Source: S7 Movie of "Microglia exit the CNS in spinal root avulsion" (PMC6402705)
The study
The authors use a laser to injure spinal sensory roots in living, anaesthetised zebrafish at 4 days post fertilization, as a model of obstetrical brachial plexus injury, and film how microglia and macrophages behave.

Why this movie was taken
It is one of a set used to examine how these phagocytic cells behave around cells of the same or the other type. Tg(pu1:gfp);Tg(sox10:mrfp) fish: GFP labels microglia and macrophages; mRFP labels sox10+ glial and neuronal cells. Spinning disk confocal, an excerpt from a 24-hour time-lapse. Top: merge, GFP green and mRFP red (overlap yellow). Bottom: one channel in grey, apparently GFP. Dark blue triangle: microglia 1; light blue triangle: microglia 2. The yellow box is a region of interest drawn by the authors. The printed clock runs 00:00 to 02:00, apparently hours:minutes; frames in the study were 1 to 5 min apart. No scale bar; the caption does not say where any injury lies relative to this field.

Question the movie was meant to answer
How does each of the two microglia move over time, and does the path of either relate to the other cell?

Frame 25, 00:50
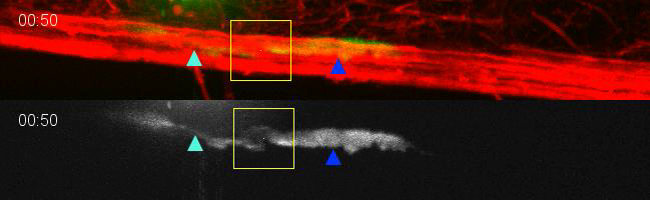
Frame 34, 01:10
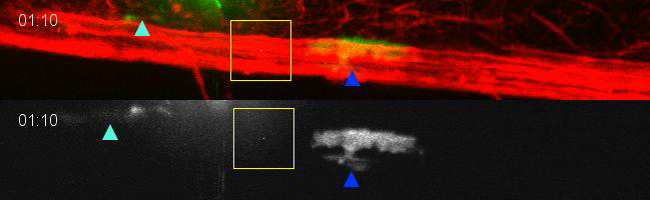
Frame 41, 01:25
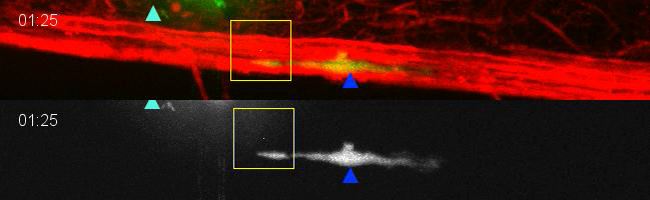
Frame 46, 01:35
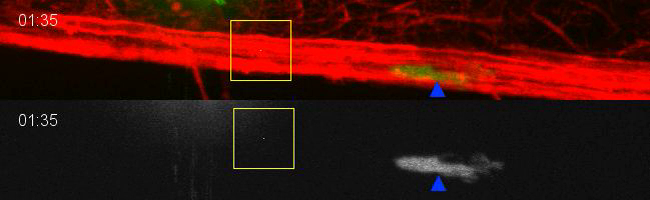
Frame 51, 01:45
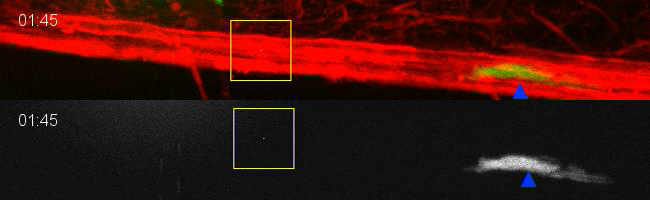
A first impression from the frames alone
Microglia 1 changes lanes by draining its whole body through a narrow side process, with the old body shrinking from both ends toward the neck. Seen: after the encounter a side process leaves the flank (00:55), branches (01:10) and spreads both ways along the fibres (01:15-01:20). The old body then shrinks from both ends into a funnel, only a stub is left at 01:25-01:30, and it is absorbed by 01:35. The cell approached along the mesh-side edge of the tract and leaves along a path nearer the other edge. Inference: a microglia that cannot go on in its lane makes a sideways opening, forms a bipolar cell in a parallel lane, and only then picks a direction. The nucleus may have to squeeze through the neck. This differs from a simple U-turn, in which the rear becomes the front. Known: leukocytes and other confined migrating cells can push cytoplasm and nucleus through narrow openings; the background does not mention such a lane change in microglia.

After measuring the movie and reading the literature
Microglia changes lanes through its own side branch
In one filmed encounter, a zebrafish spinal-cord microglia that met another microglia put out a side branch, shifted its visible body through it into a parallel path in the same nerve tract, and left the way it had come; whether the encounter caused this is untested.

This is one cell in one encounter. A 2D movie without a nuclear marker cannot show the cause, the third dimension or the path of the nucleus.

Microglia 1 moves along a longitudinal fibre tract, meets microglia 2 at about 45-50 minutes, and leaves the way it came. The reader noticed that this was not a plain reversal, and the pixels agree. The movie holds only 25 distinct images, five minutes apart. At 55 minutes a thin process appears at the middle of the flank. From 65 to 85 minutes one connected body spans both paths; at 55-60 minutes the join is not resolved. The share of GFP in the second path rises from 2% at 55 minutes to 27% at 75, 47% at 80 and 93% at 85, as the old body converges on the process, contact-facing end first. The new body extends both ways before it leaves. Mid-field, the cell came in at about a quarter of the tract's width and went out at about two thirds; further right the paths almost merge.

Two measurements go against the stronger reading. The neck, 9-13 pixels wide, is about as wide as this cell is when migrating, so a squeeze is not shown. Total GFP falls by about 40% as the transfer ends, so some change of depth is likely, and the neck could be a sheet seen edge-on. That axon bundles form the lanes is an inference.

S6 cuts both ways. A microglia there shifts once to a parallel level over about 45 minutes, with no partner seen in contact and no reversal at that moment. So a lane change does not need contact. But in 0 of 6 measurable S6 reversals was there a lateral shift comparable to S7 (medians up to 3.4 pixels against about 16), so the combination in S7 is unusual. S8 turns look in-line. The flank form was found in none of five other movies, three of them seen only coarsely.

The paper reports that both cells change direction and that this follows 83% of microglia-microglia contacts. Its distance plots cannot show a sideways move, and the passages read do not describe one.

The nearest work opened shows dendritic cells in mazes extending side protrusions and withdrawing the losers; branched macrophages do likewise on networks. What is left as new is one clear case in a microglia in a living tract. Contact-triggered lane switching stays possible but unproven. Counting lane changes with and without contact, in 3D with a nuclear marker, would decide.

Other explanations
1) U-turn in one lane with drift: rejected; merge and grey panels stay registered and the mid-field path differs by about 0.4 of tract width. Under 3%.
2) A second GFP+ cell forms the lower process: no cell enters, the process is joined to the body at 65-85 min and one cell leaves; the 55-60 min gap in the mask and the 5-min interval keep it open. About 4%.
3) The neck is a sheet seen edge-on, or the move is mainly in depth: not excluded; the 40% GFP fall favours some depth change. About 35% as a contributor, compatible with the best explanation.
4) Contact specifically induces the lane change: process 5-10 min after contact in 1 of 1 event, and 0 of 6 measured S6 reversals shift comparably, which is in favour; but S6 changes level once without contact, and contact at the S6 turns near the injury was not excluded. n=1. About 15%.
5) Nuclear squeezing through a tight pore: no nuclear label, and neck is as wide as the migrating cell. About 10%.

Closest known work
Nearest opened: PMC7265309. Dendritic cells in pillar mazes send lateral protrusions into alternative paths and withdraw the losers through microtubules, Lfc and myosin. Same principle; in vitro, another cell type. Left as new: one in vivo case in a microglia, from the flank, into a parallel path, followed by reversal.
PMC12757058 (opened): branched macrophages choose direction by competing protrusions, with zebrafish tailfin macrophages shown; the passages read have no parallel-lane reversal.
PMC4553390 (opened): about 30% of zebrafish spinal microglia patrol up and down the uninjured cord; no lane change in the passages read.
PMC9674339 (opened): microglial centrosome moves into one branch before engulfment; phagocytosis, not migration.
PMC6402705 (opened, source): same contact; reports the reversal, not the manoeuvre.
Abstract only: PMC12307229 (leukocytes dilating a path), PMC4398973 (hemocyte contact inhibition of locomotion), PMC7642122 (interneuron branching and nucleokinesis).

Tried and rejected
Conserved GFP as proof of transfer: failed, total falls about 40% after 75 min; only fractions are used. First segmentations included the drawn box and left cell; replaced by masked measurement, where the 60-min row still includes a speck at x=616. Thresholded neck width of 10-20 px replaced by half-maximum width. S6 microglia-microglia meeting at about 45-85 min not scored, because the cells overlap and identities are uncertain. S6 turn at 770 min had no matched positions. S10 T-shape near 87 min dropped, because a bright pu1+ cell overlies the microglia. Calibration from Fig 4A and S16B abandoned. Eight literature searches gave no direct match for microglial lane change.

